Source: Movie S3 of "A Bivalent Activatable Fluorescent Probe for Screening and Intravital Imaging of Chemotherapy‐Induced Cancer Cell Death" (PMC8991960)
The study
The authors make Apotracker Red, a cyclic peptide carrying a red fluorogenic BODIPY amino acid, designed to light up when it binds phosphatidylserine exposed on apoptotic cells. They test it in cultured cells, drug screens and mouse mammary tumours.

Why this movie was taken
To film macrophages and probe-labelled cells together in a tumour in a live mouse, by intravital spinning disk fluorescence microscopy. Green is EGFP in macrophages (cfms-EGFP mice); red is Apotracker Red, given to the mouse. Blue is not explained for this movie: it may be ECFP in tumour cells (used in the paper's MMTV-PyMT;ACTB-ECFP mice) or a Hoechst nuclear stain (used in its ex vivo images). The mouse was probably treated with cisplatin, as in the related experiments, but this is not stated for the movie. Single merged panel, 21 frames; frame interval and scale are not given.

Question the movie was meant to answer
How do individual macrophages and Apotracker Red-labelled cells behave relative to each other over time in the tumour?

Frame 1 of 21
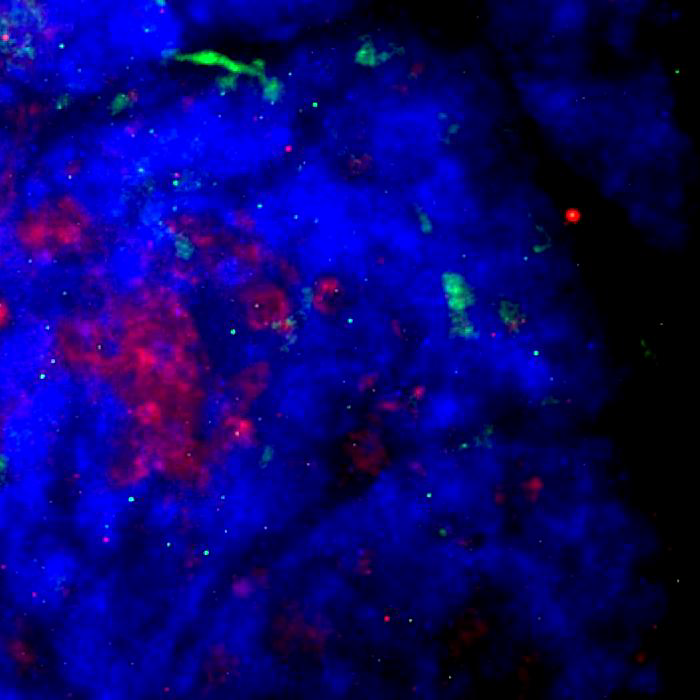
A mammary tumour packs its carcinoma cells into lobes, and macrophages live in and between them, clearing cells that die. A healthy cell's flippases keep phosphatidylserine on the inner membrane leaflet; in apoptosis caspases inactivate flippases and activate scramblases, so the lipid reaches the surface, where phagocyte receptors read it as an "eat-me" signal. Apotracker Red lights up on binding the same lipid, so the movie can ask whether EGFP macrophages approach, hold or engulf the labelled cells.

Death here is already established and patchy. Apotracker Red fills one large, ragged area within a lobe, probably a cluster of dying cells and debris, though pooled probe or necrotic cells with leaky membranes could look similar. Beside it, two rounded cells are brighter at the rim than in the centre, as expected for lipid exposed on the plasma membrane, and smaller labelled pieces nearby may be apoptotic bodies. The third label spreads continuously through the lobes without resolving nuclei, which favours ECFP in tumour cells over Hoechst, but not conclusively.

Macrophages are sparse: one stretches along a cleft at a lobe's edge, probably in stroma, while others are compact or irregular. Faint EGFP lies between the two rimmed cells, with Apotracker Red mixed into its lower end; this could be contact, ingested material, or simple overlap in depth.

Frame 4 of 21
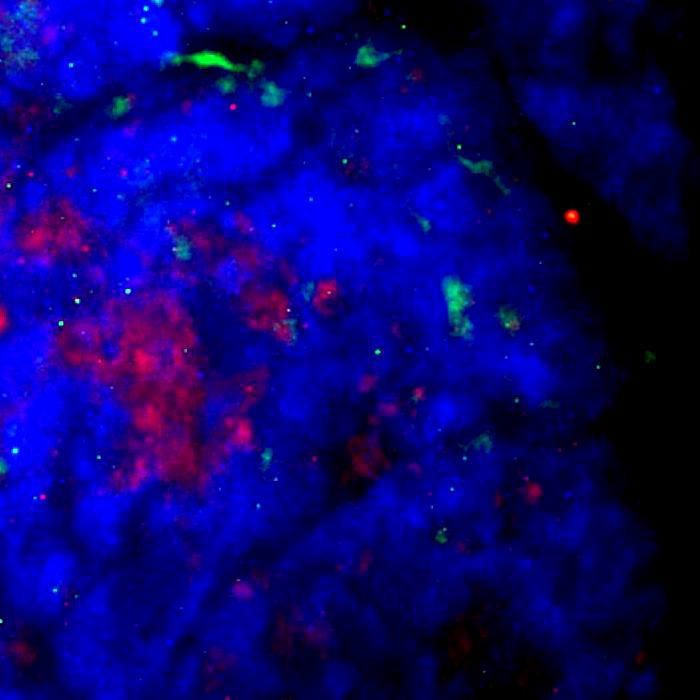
One EGFP cell is patrolling while most of the others stay put. A compact cell appears inside the lobe's edge, shifts slightly, then stretches into a thin body with a trailing process. A faint crescent nearer the margin has gone from its first position and is probably the same cell, which would make the first step the longest. Such reshaping fits actin-driven, amoeboid crawling; a monocyte or neutrophil is possible, since both also express *c-fms* (*Csf1r*) promoter reporters (PMC5834790). A faint Apotracker Red patch lies farther inside the lobe, still more than two of the cell's lengths away, so surveillance and homing cannot yet be told apart.

The faint EGFP beside the two labelled cells keeps its place while its outline changes. Its lower part still borders or overlaps Apotracker Red, which makes lasting contact more likely than a passing encounter, though depth overlap remains possible. The larger labelled cell's rim becomes patchier, perhaps through blebbing, fragmentation or a small focus shift. No engulfment is visible, and the large labelled patch barely changes.

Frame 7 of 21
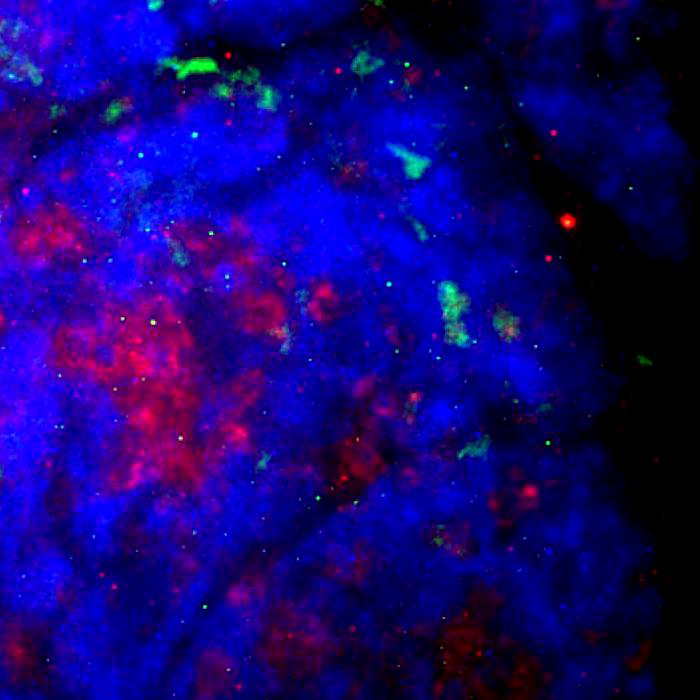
The patrolling EGFP cell is now migrating persistently deeper into the lobe, covering more ground in the last two steps than in the first. It begins long and thin, then gathers into a broader body with a process pointing ahead, consistent with actin-driven protrusion followed by rear contraction. A faint Apotracker Red patch lies roughly ahead, so homing is possible, but no contact has been made.

The cleft macrophage shortens and thickens, apparently withdrawing one process while staying in place: local probing rather than travel. The EGFP beside the two rimmed cells also stays, still mixed with label at its lower end. A compact EGFP cell near the lobe's outer edge likewise keeps mixed label, which could be ingested material or depth overlap.

Apotracker Red brightens abruptly across many regions at once, which suggests an imaging change more than a wave of death. The larger labelled cell's rim is clear again, so its earlier patchiness was probably focus-related, not fragmentation.

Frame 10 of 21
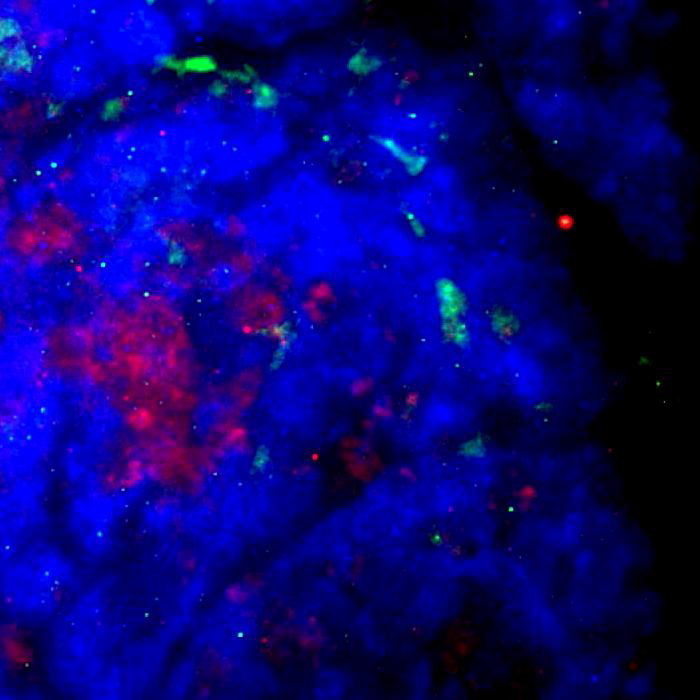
The macrophage beside the two rimmed cells is now probing in two directions. Its body stays at the larger cell's corner, where EGFP and Apotracker Red mix, while one short arm lies along that cell's lower edge and a second, longer arm extends away, toward a labelled outlier of the large area. Sustained reshaping at one place makes real contact more likely than a chance overlap in depth. It may be sampling exposed phosphatidylserine or nibbling off fragments, but no phagocytic cup closes and the labelled cell keeps its rim. The fainter EGFP between the two cells fades, so it was either another process, now withdrawn, or a cell leaving focus.

The patrolling cell has stalled. Its broad end hardly moves while the leading process extends, so protrusion continues without the rear following. The process passes the faint labelled patch without touching it, which weakens the homing idea.

At frame 9, Apotracker Red drops back near its earlier level everywhere at once, the large labelled area included, too fast and too widely for clearance by a few macrophages. This supports an imaging cause for the brightening of frames 7 and 8.

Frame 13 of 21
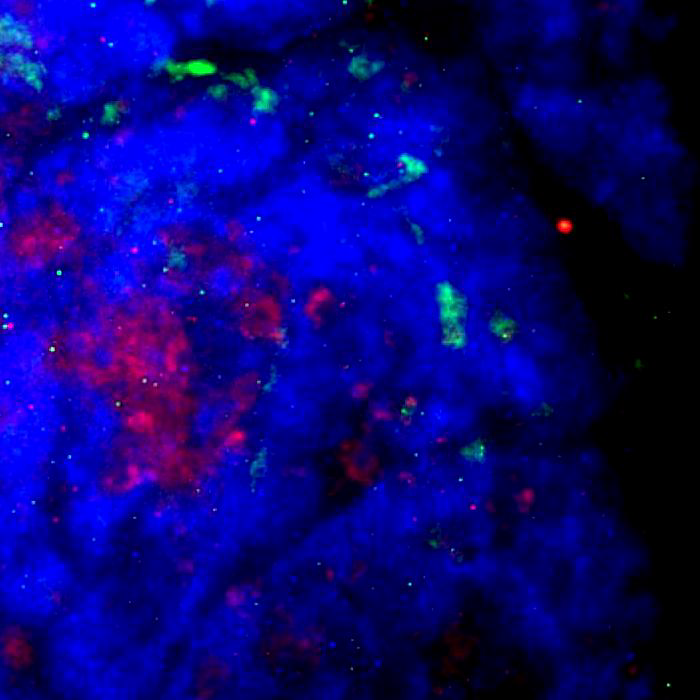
The patrolling EGFP cell is changing direction. It first withdraws the process it had sent past the faint Apotracker Red patch, gathers into a short body, then sends a new process along the patch's other side, while its broad end stays nearly in place. This fits actin collapsing at one front and rebuilding at another. The new tip lies nearer the patch than any earlier process. Testing both sides could mean a weak local cue, but random search explains it equally well, as no contact is visible.

The macrophage probing the larger rimmed cell seems to be moving part of itself to another target. Its outward arm separates from the EGFP left at the rim by frame 12 and now borders the labelled outlier of the large area. A narrow bridge out of focus, a process changing hands between targets, or a second macrophage would look alike. The rimmed cell keeps its label, so this encounter has not ended in whole-cell engulfment; nibbling cannot be excluded.

Elsewhere, EGFP that already lay faintly against a small labelled fragment deeper in the lobe brightens, so an existing contact with a probable apoptotic body strengthens or comes into focus. The large labelled area persists, so clearance remains slow here.

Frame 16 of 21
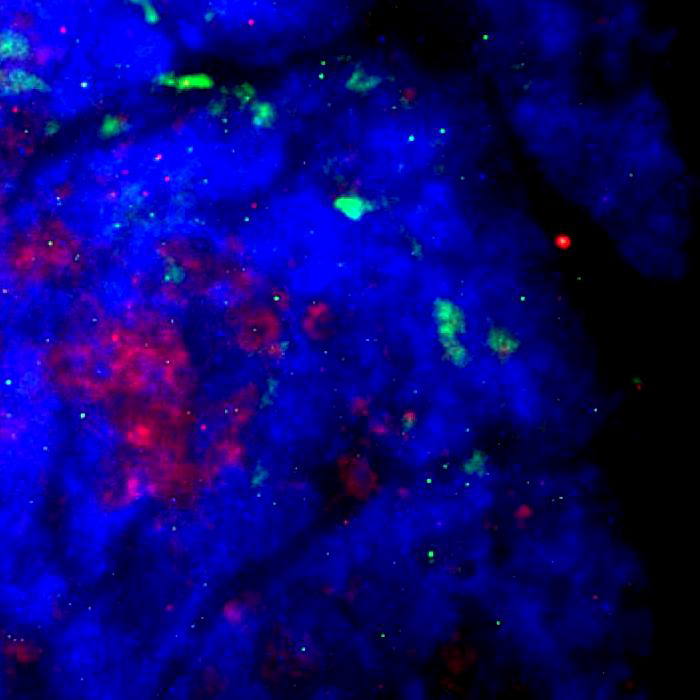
The patrolling EGFP cell has committed to its new front and reached the faint Apotracker Red patch. Its newest process becomes the route: the cell's bulk moves into it in one quick step, leaving a separate-looking remnant at the old rear, which is then drawn in. The cell then advances more slowly as a bright, compact body with a short tail, and by frame 16 its flank lies against the patch and covers part of the area the label occupied before. This fits cytoplasm and nucleus being squeezed forward by actomyosin contraction behind a stabilised protrusion. Arrival after trying both sides makes guidance by a local cue more plausible, but one encounter could still be chance, and overlap in depth is not excluded.

The other macrophages hold their sites; their shared displacement with the labelled cells is tissue drift. One elongated macrophage narrows at its middle without travelling.

The EGFP piece that left the larger rimmed cell stays along the labelled outlier, while the remnant at the rim weakens. EGFP still borders the small fragment deeper in the lobe. Neither target is taken in, and both rimmed cells persist.

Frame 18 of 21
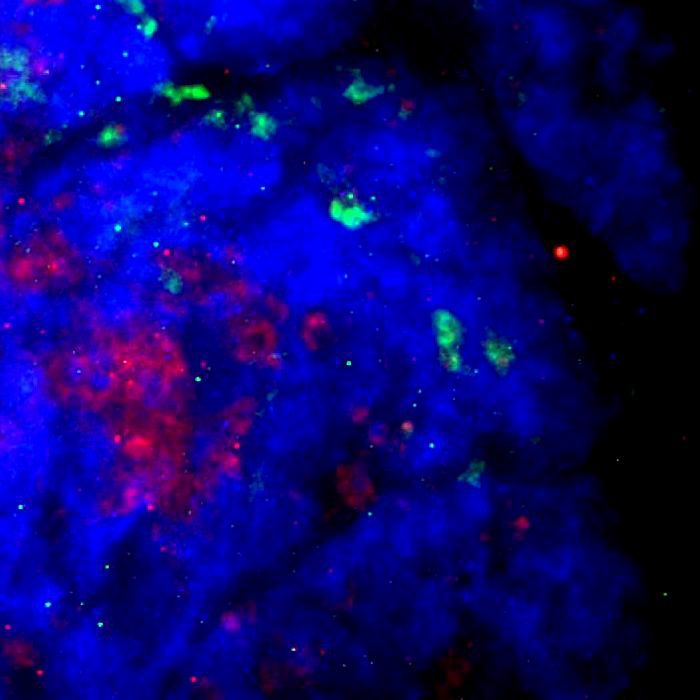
The patrolling EGFP cell has stopped against the Apotracker Red patch and is remodelling there. It first keeps its compact body and short tail, then takes in most of the tail and broadens; a lobe rises beside the label, which now sits in a shallow notch along the cell's margin. Its small displacement is no more than the drift shared by neighbouring cells. This resembles an incomplete phagocytic cup: in *Drosophila* embryos, macrophages can envelop dying cells with lamellipodial cups (PMC7262594). Ordinary probing of a neighbour would look similar, and label stays visible at the rim of the notch, so uptake is not shown. Feeding, or an attempt at it, is a reasonable explanation for the stop.

The EGFP along the labelled outlier and at the larger rimmed cell fades together, through withdrawal or loss of focus, yet both rimmed cells remain. At the small fragment deeper in the lobe, EGFP now overlaps the label more than it lies beside it; this could be early uptake, but a depth shift would look the same. A compact macrophage beneath the cleft still abuts another labelled speck. The large labelled area persists, with no sign of bulk clearance.

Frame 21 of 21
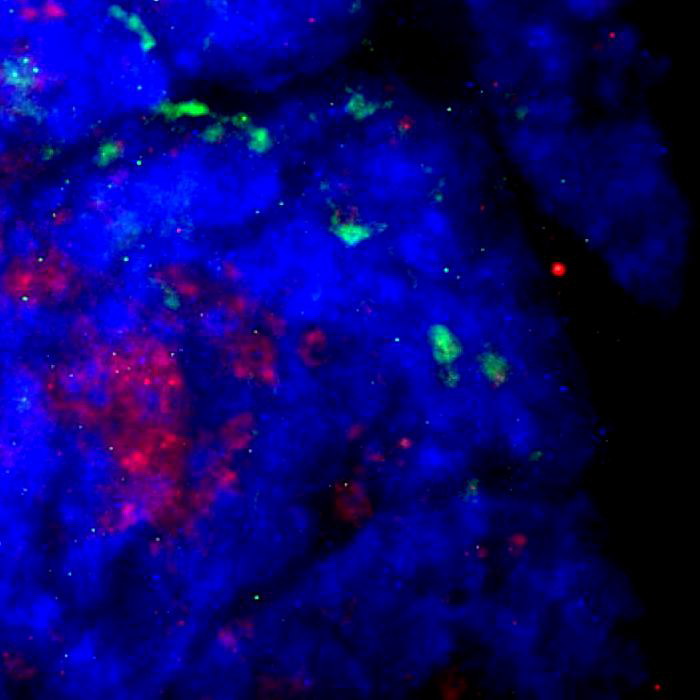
The patrolling EGFP cell stays parked against the Apotracker Red patch without completing a visible engulfment. The lobe that flanked the label flattens and the label again shows along the cell's margin, undiminished, so the cup-like shape was shallow and reversible. The body dims while fine processes reach out to either side, one of them beside the label, and its displacement is little more than tissue drift. This looks like prolonged contact with repeated probing; small bites cannot be excluded.

The elongated macrophage nearer the lobe's outer edge draws its bulk into one rounded end, leaving a shrinking, faint tail, as expected from actomyosin contraction. Along the cleft, a thin EGFP strand reappears between two neighbouring macrophages that were joined more broadly early on, perhaps a touching process that withdrew and re-extended, or one moving in and out of focus.

The small labelled fragment deeper in the lobe loses its overlapping EGFP but keeps Apotracker Red, weakening my suggestion of early uptake. The smaller rimmed cell dims by about a quarter, perhaps through focus, but both rimmed cells and the large labelled area remain: these macrophages contact, sample and reshape, but no whole-cell engulfment is seen.

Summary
In a tumour, dying cells expose phosphatidylserine, which macrophage receptors read as an "eat-me" signal and Apotracker Red is designed to report. Times are frame numbers, because the interval is unknown. Death is patchy and already established at frame 1: a large labelled area and two rim-labelled cells persist to frame 21. The broad brightening of frames 7 and 8, gone at frame 9, was probably an imaging change.

Most EGFP cells stay at their sites and reshape. One, a macrophage or possibly a monocyte or neutrophil, travels. It stretches by frame 4, migrates deeper by frame 7, stalls at frame 10, changes front at frame 13, and reaches a faint labelled patch by frame 16. It then stays against the patch to frame 21, forming a shallow, cup-like notch around label at frame 18 that opens again. This fits actin protrusion alternating with actomyosin contraction. Another EGFP cell probes the larger rimmed cell around frame 10; a piece of it, or a second cell, then lies along a neighbouring labelled body (frames 12–16) and fades. Neighbouring cells share a tissue drift, most obvious after frame 13.

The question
The movie answers partly. Macrophages differ: one roams and then parks at a labelled patch, while most stay and probe. The roaming cell's approach is indirect, and one arrival cannot separate homing from chance, but its long stop beside the label is the clearest sustained association. Others are the process along the larger rimmed cell (around frame 10) and EGFP against a small fragment, faint early, strongest around frames 13–18 and nearly gone at frame 21. None ends in visible engulfment: patch, rimmed cell and fragment all keep label at frame 21. Contact, nibbling and depth overlap cannot be separated in single merged images, and without time or scale, speeds and contact durations are unknown.

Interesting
1. The roaming cell sends processes along one side of a faint labelled patch, then the other (frames 10–13), before settling against it (frames 16–21). It could be following a weak "find-me" cue such as ATP, or have met the patch at random. Confidence in the reorientation and arrival is high, in guidance low. Test many tracks against target positions, with and without P2Y2 blockade.

2. A compact EGFP cell near the lobe's outer edge keeps mixed label in frames 1, 7, 13, 16 and 21. It could hold ingested apoptotic material, though autofluorescence, probe uptake or depth overlap would look similar; a brighter EGFP neighbour shows far less red signal, so simple bleed-through is unlikely. Confidence is moderate for persistence, low for ingestion. Test with z-stacks, a lysosomal marker and a mouse without probe.

3. The large labelled area shows no bulk clearance and few EGFP cells within it. Local efferocytosis may be limited by macrophage number, access or "don't-eat-me" signals such as CD47, or the area may be necrotic. Confidence is moderate that it persists, low on cause. Test with cleaved caspase-3 and membrane-integrity staining, longer imaging and CD47 blockade.

